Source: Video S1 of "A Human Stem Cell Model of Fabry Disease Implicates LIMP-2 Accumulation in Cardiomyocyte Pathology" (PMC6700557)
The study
The authors make cardiomyocytes (heart muscle cells) from human induced pluripotent stem cells (iPSCs) of healthy men and of men with Fabry disease, a lysosomal storage disorder caused by GLA mutations, and compare their function and proteins.

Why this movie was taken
It documents two stages of the cardiac differentiation protocol. Cells are differentiated as a monolayer with BMP4 and small molecules targeting the WNT pathway, moved at day 11 to suspension culture for 3 days to form spheres, then purified on a magnetic antibody column at day 14 and replated as a monolayer on Matrigel. The movie shows typical spheres first, then a typical purified population. The images look like transmitted light with no fluorescent marker; the paper does not describe the imaging. It does not say whether the cells are control or Fabry, and gives no frame interval, scale or exact age of the replated cells. The nearly dark opening frame is not explained.

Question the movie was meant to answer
What do the cells look like, and how do they behave, as spheres and as a replated monolayer after purification?

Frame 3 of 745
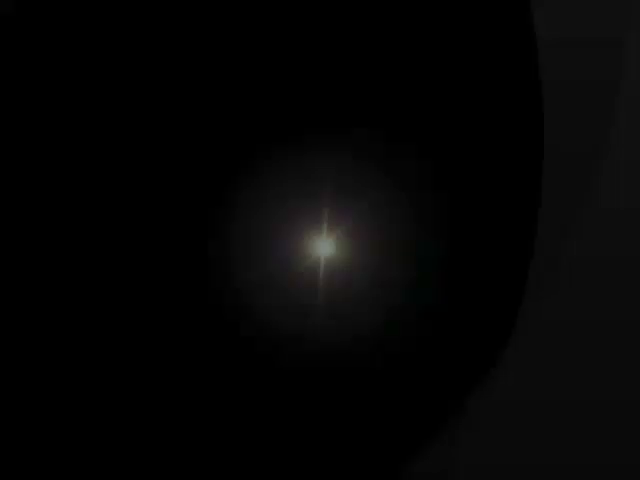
The system is human heart muscle made in a dish: iPSCs pushed by BMP4 and timed WNT manipulation through mesoderm into cardiomyocytes. In such cells generally, a spontaneous action potential opens L-type calcium channels, the calcium that enters releases more from the sarcoplasmic reticulum, and troponin then lets myosin pull on actin in the sarcomeres. Gap junctions pass the depolarisation on, so coupled neighbours contract almost together. In Fabry cells, GLA mutations cripple the lysosomal enzyme α-galactosidase A, so the glycolipid Gb3 accumulates, which could disturb excitability or contraction; the movie does not say which genotype it shows.

The movie follows the cells through two arrangements: first as spheres, where after day 11 they adhere to one another in suspension, and then as a purified layer attached to Matrigel. The question is what form they take and whether they beat, singly or in concert. With no marker, motion would be the only readout, showing contraction but not calcium, voltage or stored lipid.

The cells' present state cannot be read: this nearly dark frame, with a glare point and a curved edge that are probably an opening graphic, resolves no cell or sphere, so it says nothing about beating or health.

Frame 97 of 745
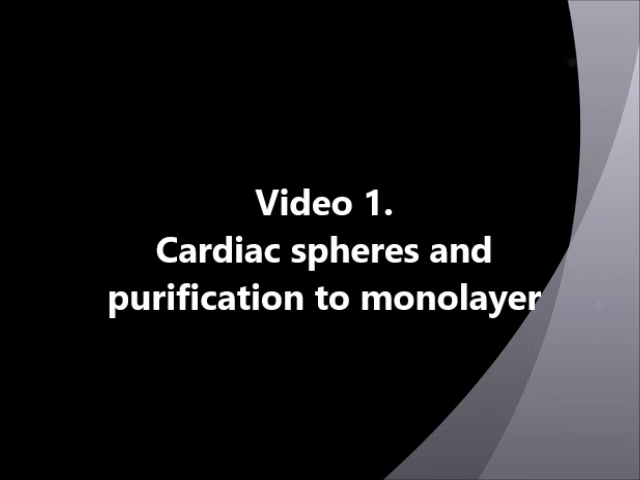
No cells have appeared yet: this stretch is an animated title card reading "Cardiac spheres and purification to monolayer", so it tells us nothing about beating or cell health.

The title does confirm the order of the two preparations. The biological step between them is a drastic one for the cells: to pass through the magnetic column, cardiomyocytes must first be separated from the sphere, which generally means cutting cadherin adhesions and gap-junction coupling. Replated cells then have to grip Matrigel through integrins and rebuild those contacts before they can beat together. Whether they do so here is what the later monolayer footage can test.

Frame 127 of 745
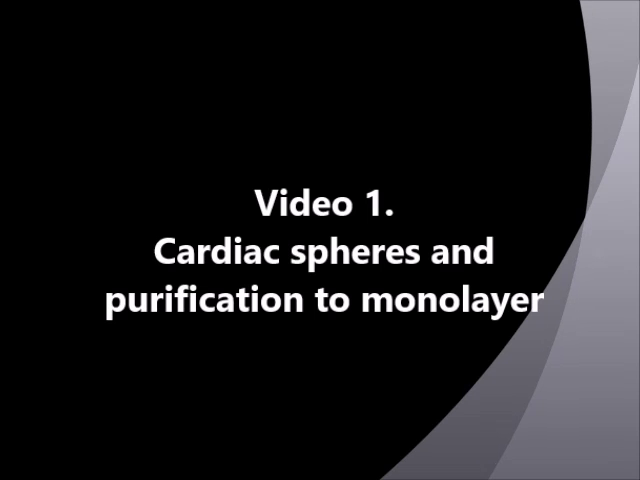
The cardiomyocytes are still out of view: the title card simply continues, so this interval adds no evidence about sphere form, beating or cell health, and its drifting graphics should not be taken for contraction.

The spheres, named first in the title, should be the first preparation to appear. In other iPSC-derived cardiac aggregates, cadherin adhesion holds cells in a compact three-dimensional mass, and gap junctions let a pacemaking region drive the rest. If these spheres are coupled that way, each one should shorten and relax as a unit, while separate spheres, lacking electrical contact, could keep different rhythms. Before purification they may also contain non-muscle cells, which would be pulled along passively, so whole-sphere motion alone would not show that every cell is a cardiomyocyte.

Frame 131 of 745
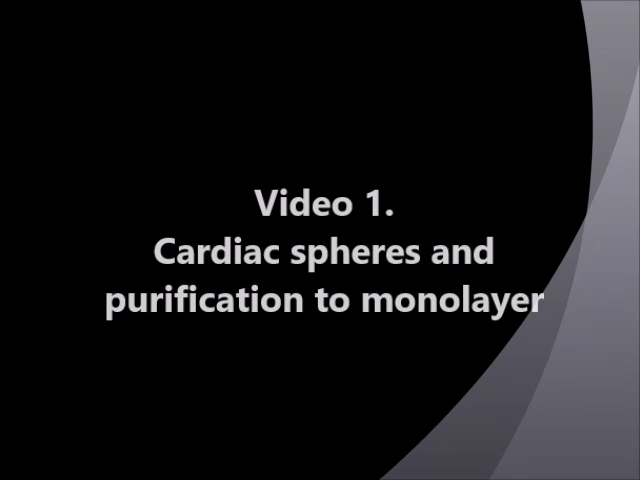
The cardiomyocytes remain unseen: the title card is only fading out, so this dimming is an editing transition, not a change in the cells, and it adds nothing about sphere form, beating or health.

The fade does suggest that footage of the spheres is about to begin, which makes it worth settling what would count as a beat. Cardiomyocyte contraction should appear as a brief shortening followed by relaxation back to the same shape, repeated at intervals, because calcium is pumped back into the sarcoplasmic reticulum and out of the cell after each release. A sphere floating in medium can also drift or rotate passively, and that would carry it along without such a return. Since the paper gives no frame interval, a rhythm counted in frames could compare spheres within a clip but could not safely be turned into beats per minute.

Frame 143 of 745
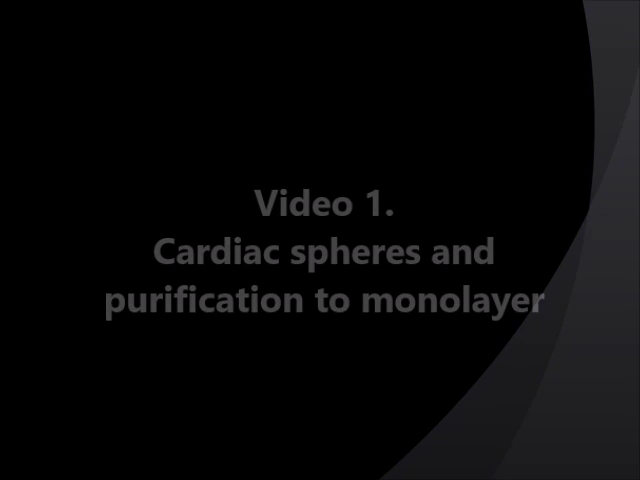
The cardiomyocytes have still not come into view: the title card has now faded almost to black, so this interval tells us nothing new about sphere form, beating or health.

One point is worth adding before the spheres appear. A cell in suspension has no stiff substrate to pull against, so its sarcomeres work mainly against neighbouring cells and whatever matrix the sphere has made. If the sphere muscle is coupled, contraction should therefore show as the whole outline drawing inward or twisting. After replating, integrin adhesions to Matrigel would resist shortening, so the same contractile machinery might produce smaller, more local displacements. A difference in visible motion between the two preparations would thus not, by itself, mean that purification had strengthened or weakened the cells.

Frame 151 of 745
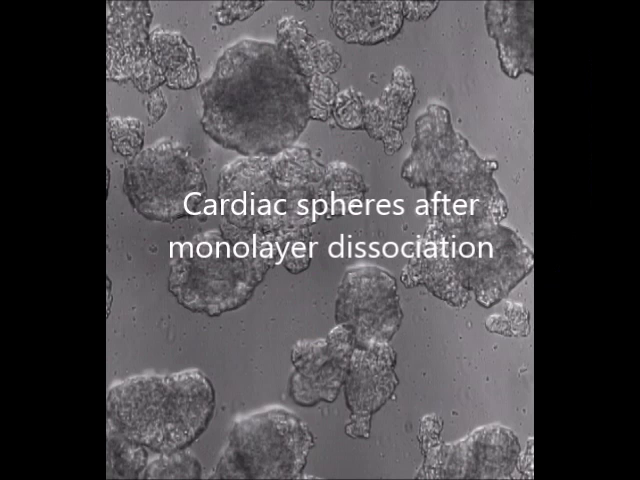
The cells have now come into view as three-dimensional aggregates, captioned as spheres formed after the differentiation monolayer was dissociated. Having lost their attachment to the dish, they hold on to each other, probably through cadherins. Cortical tension then tends to round up a cohesive mass. The process looks uneven here: some aggregates are compact with smooth outlines, while others are lobed, angular or chained together, with bumpy surfaces where individual cells bulge. The irregular ones could be fragments of the original sheet that have not fully rounded, or smaller aggregates in the process of fusing; one image cannot separate these. The darker middle of the largest sphere fits a thicker stack of cells and does not by itself indicate a dying core.

Many aggregates touch, so my earlier picture of separate spheres with independent rhythms needs qualifying: touching neighbours may be coupled by gap junctions, or may simply tug on each other. This first view cannot yet show beating.

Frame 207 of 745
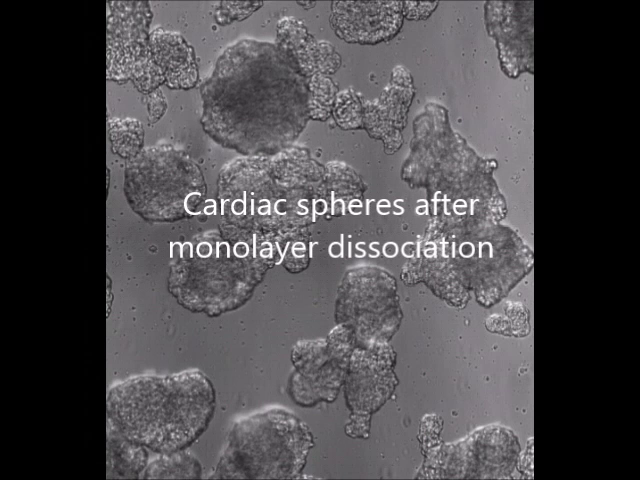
The spheres are beating. Over this interval one aggregate after another is pulled out of its resting shape and most then recover, which is what calcium-triggered shortening and relaxation should look like. A dark aggregate at the edge of the field moves first (near frame 165). Then come the right lobe of the central cluster and the rounder sphere below it (near 173), then the large compact sphere with its chain and the forked aggregate at the chain's free end (near 187). The small sphere and the round one it touches, left of the central cluster, start at about 197, and the angular mass is just starting at 207. The three-lobed clump stays still.

The staggered timing rules out a shift of the whole field. It also means the aggregates do not share one rhythm, as expected if muscle in separate aggregates has its own pacemaking region and no electrical path to the others. The exception is the large sphere and its chain, which move together: the sphere twists, one rim going up as the other goes down, while the fork's free tip is pulled toward it by about 6% of the fork's length.

Form and contacts persist between beats, with no fusion. In other cardiac spheroids fusion takes hours (PMC5929561), so this fits a short recording.

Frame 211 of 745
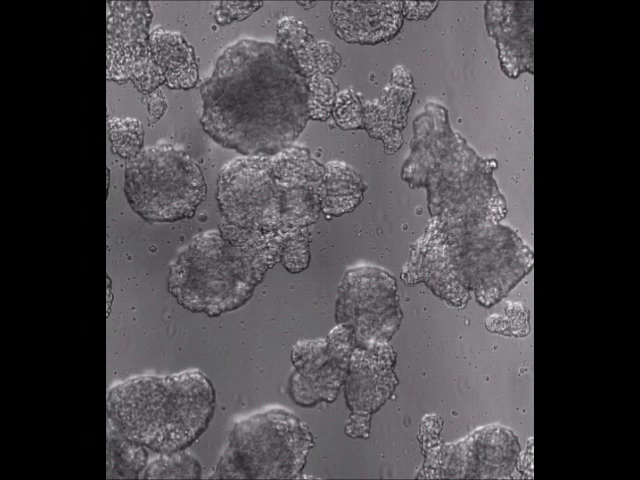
The angular mass and the round sphere are caught in mid-contraction. The angular mass's free upper tip and the foot on its opposite side are both still pulled away from their resting places, and the small and round spheres left of the central cluster have not yet relaxed. Little changes across these four frames because each beat lasts several times longer than that. The large sphere and its chain have by now returned to rest, so neighbours a sphere's width apart are in opposite phases of their cycles.

With the caption gone, the central cluster can be read as several cohesive lobes. Clefts still separate some of them, while a ragged bridge of bumpy cells joins the cluster to the rounder sphere below. Cells at such contacts probably adhere through cadherins before tension and rearrangement smooth the boundary, so the cluster may be several aggregates caught partway through merging. A sheet fragment folding into lobes would look similar. The right lobe and the sphere across the bridge moved in the same beat near frame 173, which fits gap-junction coupling across the bridge, although a mechanical tug could add to it.

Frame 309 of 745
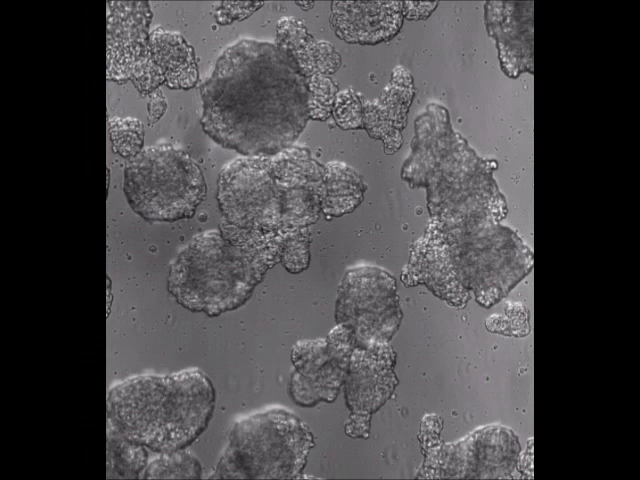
The spheres run through a round of beats, each on its own schedule. The angular mass relaxes by about frame 230 and contracts again near 300, some 85 frames after its last beat. The large sphere, its chain and the fork contract together near 275, about 87 frames after theirs, and the small and round spheres left of the central cluster peak near 300, roughly 92 to 96 frames after theirs. Aggregates at the edges of the field beat at other moments, near 248 and 265, while the right lobe of the central cluster and the sphere across its bridge rest throughout. At 309 the angular mass and the round sphere are still relaxing.

The repeated quick displacement with slower recovery to the same shape marks this as muscle and not passive rocking. Drift or flow would move unattached aggregates without bringing them back, and the three-lobed clump stays still nearby. Chained aggregates that share a beat probably do so through gap junctions, since spheroids in contact can form one electrical tissue within 7 hours in other work (PMC5929561). Touching is not enough, however: the central cluster lies against the large sphere and does not follow it.

Architecture does not change, so adhesion withstands the beating.

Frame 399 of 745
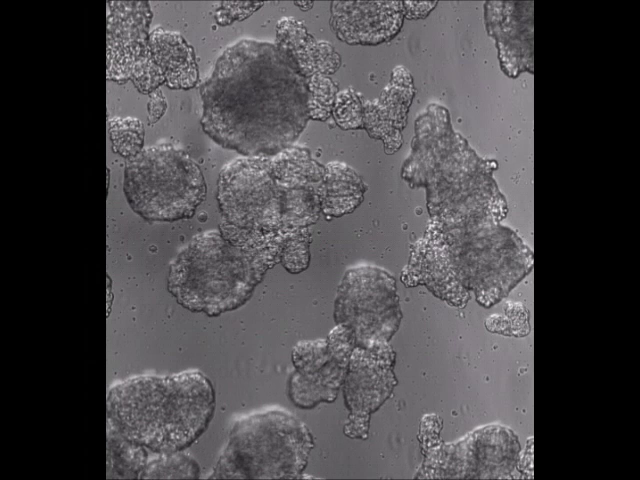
The beating continues in the same order, now enough to compare rhythms. The right lobe of the central cluster and the sphere across its bridge contract together near frame 321, about 148 frames after their last beat. A dark aggregate at the field's edge follows near 333, then the large sphere with its chain and fork near 361, the angular mass near 376, and the small and round spheres left of the central cluster near 393. At 399 the round sphere is still contracted.

The forked aggregate's momentary loss of crisp texture is therefore part of a beat: its free tip swings toward the large sphere and back, for the third time and by nearly the same amount. The large sphere is not steady, but its rim moves by only about 1% of its diameter, probably because a thick mass deforms less visibly than a slender free arm.

Most aggregates repeat every 82 to 96 frames and some only every 145 or so, so each connected group keeps its own pace. The cluster below the center is less regular. It beat near 187 and 270, skipped the next turn while the large sphere beat near 361, and begins to move again only at 399. Such skipping could reflect an unstable pacemaker or failed conduction; motion cannot say which.

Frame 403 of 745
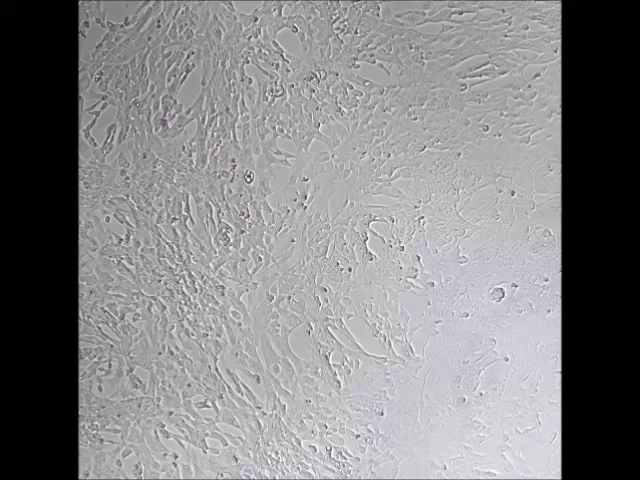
The cardiomyocytes are now seen flattened on a surface, almost certainly the purified population replated on Matrigel. This is a cut between preparations, so the spreading itself was not filmed. Freed from the spheres, the cells have presumably gripped Matrigel through integrins and pulled themselves out along it. Many are elongated and lie side by side in streams, with slender processes reaching across the cell-free gaps. Neighbours that touch this way can align by contact and rebuild cadherin and gap junctions, giving a beat a path through the sheet, though contact alone does not prove coupling.

The layer is uneven: crowded, sharply outlined cells give way to a flatter, fainter region where cells may be thinly spread, although focus or lighting could also mute their edges. Scattered round bodies are probably poorly attached or dying cells, common after dissociation. Shape cannot confirm purity, since flat non-muscle cells may look similar, and one view cannot show beating.

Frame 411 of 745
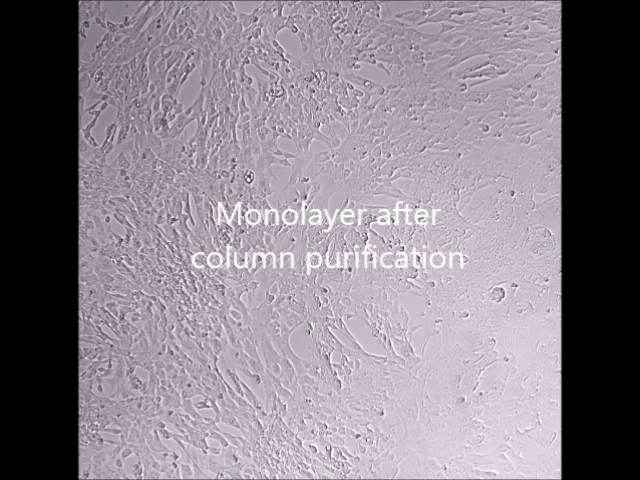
The replated cells contract. Between frames 407 and 409 the crowded stream of elongated cells is pulled along its own length, and cells elsewhere in the layer are displaced at the same moment in other directions; at 411 they are still held there. The shift is only a small fraction of a cell length, as expected where integrin adhesions to Matrigel resist shortening. Because different patches move in different directions, it is not a jolt of the dish. The overall tint shift crosses cells and empty gaps alike, so it is a camera or lighting change and not a calcium or metabolic signal. One displacement does not yet show a rhythm.

The caption now confirms that this is the column-purified monolayer, which my last note only inferred. The antibody step sorts cells by surface proteins, so it enriches cardiomyocytes without proving that every cell here is one.

Cells bordering the gaps have smooth, inward-curving edges strung between attachment points. Adherent cells generally form such arcs when actomyosin tension pulls the free edge between integrin adhesions. The layer is therefore probably under steady tension, on which the beat is superimposed.

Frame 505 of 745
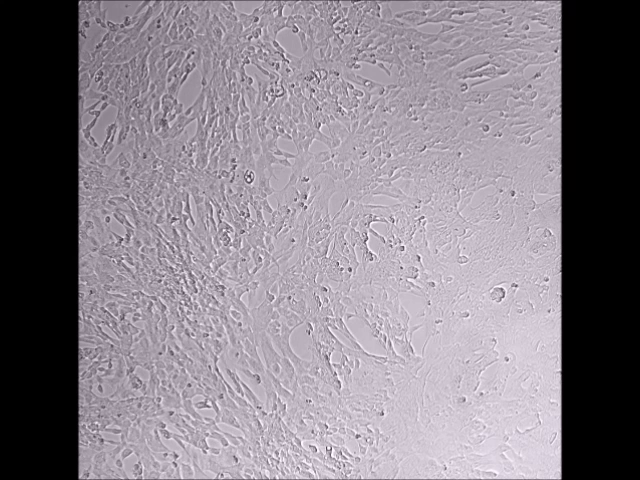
The purified layer beats as one. After relaxing by about frame 421, it contracts with onsets near 451, 474 and 496, roughly 22 frames apart. The beat expected near 429 shows only as a fragment, because the clip then repeats one picture until about 447. Each contraction develops within a few frames and fades over about 15, and the layer returns to its resting positions, so the attachments hold.

The crowded stream shows a two-part beat: it is pulled one way along its length, swings past its resting place in the opposite direction, then settles; at 505 it is in that second phase. Comparable multiphasic motion occurs in other iPSC-cardiomyocyte layers on rigid surfaces, even when their action potentials are uniform. There it is attributed to unequal neighbours stretching one another (PMC9299844), a likely explanation here too.

With the caption gone, the middle of the layer proves to be a patchwork. Thin, flat cells fan out around clear spaces, and below them more granular cells crowd together. These gaps might have been expected to slow or block excitation in the bridges between them, but cells around them start in the same beat, so the bridges probably conduct through gap junctions.

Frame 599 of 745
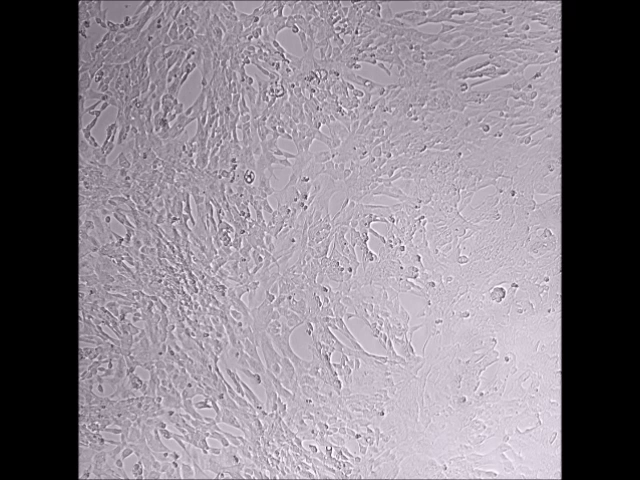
The purified layer keeps a steady, shared beat, with four contractions beginning near frames 517, 541, 563 and 587 and the layer at rest again by 599. The intervals stay close to 22 to 24 frames, which suggests that one pacemaking region, or a set of cells locked to a common rhythm, drives the whole field. Streams, flatter cells and gap borders all begin within about two frames of one another, too quickly for this recording to show where a beat starts or which way it spreads.

The movement is unequal, however. The crowded stream shifts most, still by only a small fraction of a cell length, while the flat region and the rim of the central gap shift much less. Neighbouring patches are pulled in different, sometimes opposite, directions. When cells joined end to end and anchored to Matrigel all contract at once, stronger ones can shorten only by stretching weaker ones, so much of the tension never appears as displacement. The still patches may therefore be balanced muscle, or thin or non-muscle cells dragged along.

No cell migrates, closes a gap or detaches. In other adherent cultures such remodelling usually takes hours, so this fits a short recording.

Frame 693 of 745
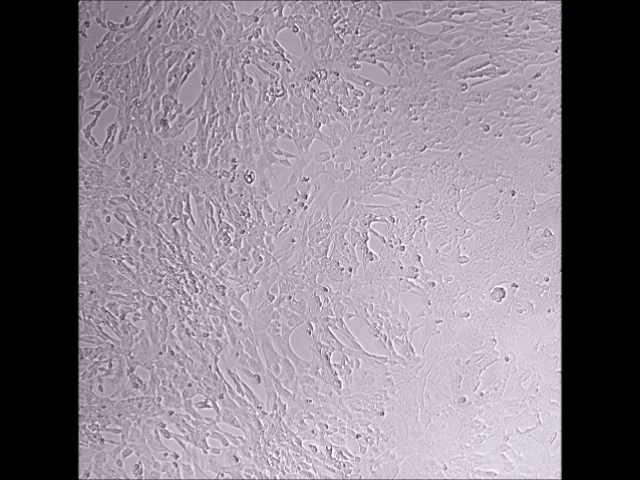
The purified layer goes on beating without visible fatigue or change of pace: four more contractions begin near frames 609, 631, 653 and 675, and the layer is at rest again at 693. The crowded stream is pulled nearly the same distance each time and repeats its swing past rest. Calcium release and re-uptake therefore seem to complete each cycle before the next begins, although calcium itself is not reported here.

The round bodies on and between the cells act as passive markers. The large one in the flatter region rocks very slightly with the beat and lags the strongest movement, as if carried by the sheet, while others barely move. Such small motion fits firm anchorage, which lets neighbouring cells pull against one another with little net travel.

The cells had to be separated to pass the column, so a shared beat implies that they have since regained sarcomere function and rebuilt enough electrical contact to act together. Mechanical coupling may help, since spheroids can synchronise through a shared support without touching (PMC8313529). With genotype and age unknown, neither the regularity nor the small size of the beats can be attributed to Fabry disease.

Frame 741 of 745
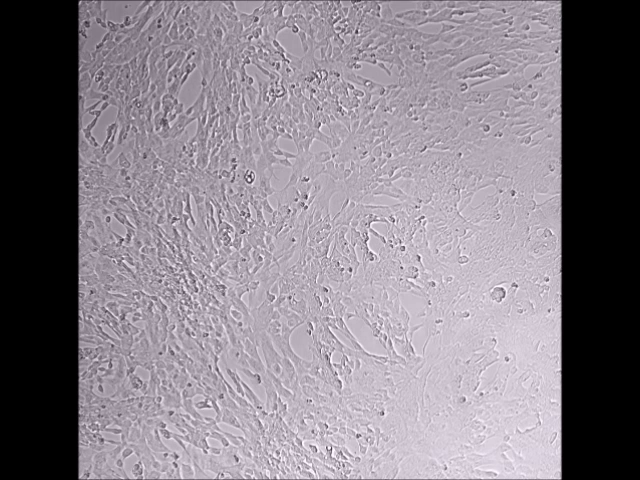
The purified layer ends the movie still beating, with contractions beginning near frames 699, 721 and 741, so the last view catches the crowded stream displaced and not at rest. Counting the cut-short one, about 16 contractions have begun since the layer appeared, spaced on average 22 frames apart. That regularity is a property of the tissue, but with no frame interval it cannot be turned into beats per minute.

The movie therefore answers the question of behaviour as well as form. Held mostly by one another, the cells made rounded or lobed masses in which each connected group beat at its own pace. Gripping Matrigel, they spread into a patchy, aligned sheet whose patches all contract together. The likeliest reason is continuity: the sheet gives excitation a path across the whole field, whereas separate spheres lack one. The movement per beat is smaller in the sheet than at a sphere's free arms, which fits anchorage to a firm surface and does not mean weaker muscle. Calcium or voltage recordings could test how excitation spreads and whether the still patches are muscle at all.

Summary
The system is human heart muscle derived from iPSCs. In such cells generally, action potentials admit calcium, sarcomeres shorten, and gap junctions spread the beat. The movie opens with a title card (frames 3–143) that shows no cells. From frames 151 to 399, cells in suspension hold together as compact spheres, lobed clusters and chains, probably through cadherins and cortical tension. Most of them beat: each is displaced and returns to the same shape, repeatedly, and at different moments from its neighbours. Joined aggregates can share a beat, as the large sphere, its chain and the forked aggregate do near 187, 275 and 361. Contacts persist without visible fusion.

A cut at about frame 403 leads to the column-purified layer, so separation, attachment and spreading were not filmed. There the cells lie flattened in aligned streams, bordering gaps with inward-curving edges that suggest steady actomyosin tension between adhesions. The whole layer contracts together about every 22 frames, from 409 to 741, with shifts of a small fraction of a cell length. The contrast fits separate masses with no common electrical path versus a connected sheet anchored to Matrigel, although purification and time in culture also differ.

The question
The movie answers this well for form and for beating. As spheres, the cells make rounded, lobed or chained masses (151–399, well seen at 309). Most connected groups beat every 82–96 frames, some about every 145, out of phase with one another, and a few aggregates such as the three-lobed clump stay still. As a replated layer they form a patchy, aligned sheet with cell-free gaps and scattered round bodies (403–741), and about 16 regular, field-wide contractions begin. Rates in beats per minute, and a comparison of rate between the two preparations, cannot be given, because the frame interval is unknown and the two clips repeat pictures differently. Conduction direction, purity and any Fabry effect cannot be judged either.

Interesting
1. Contact does not guarantee a shared rhythm. The chain follows the large sphere, and the central cluster's right lobe beats with the sphere across its bridge (173, 321), yet the cluster touching the large sphere does not follow it. Gap junctions may have formed at some contacts only; a mechanical tug is an alternative where motion is shared. The timing is certain, the cause is not. Voltage imaging with a gap-junction blocker, and with the myosin inhibitor blebbistatin to remove the tug, would separate them.

2. Some aggregates pause or keep still (the cluster below the center after 271; the three-lobed clump throughout). They may hold little muscle, an unstable pacemaker or a conduction block. Confidence in the pause is good, in its cause low. A calcium dye followed by troponin staining would tell.

3. The layer starts each beat together but moves unevenly, and the crowded stream swings past rest before settling (for example 565–573). Similar multiphasic motion on rigid surfaces occurs with uniform action potentials and is attributed to unequal neighbours stretching one another (PMC9299844). This is a likely but untested explanation here; non-muscle patches could add to it. Repeating the recording on a soft gel, with voltage mapping and troponin and vimentin staining, would test it.

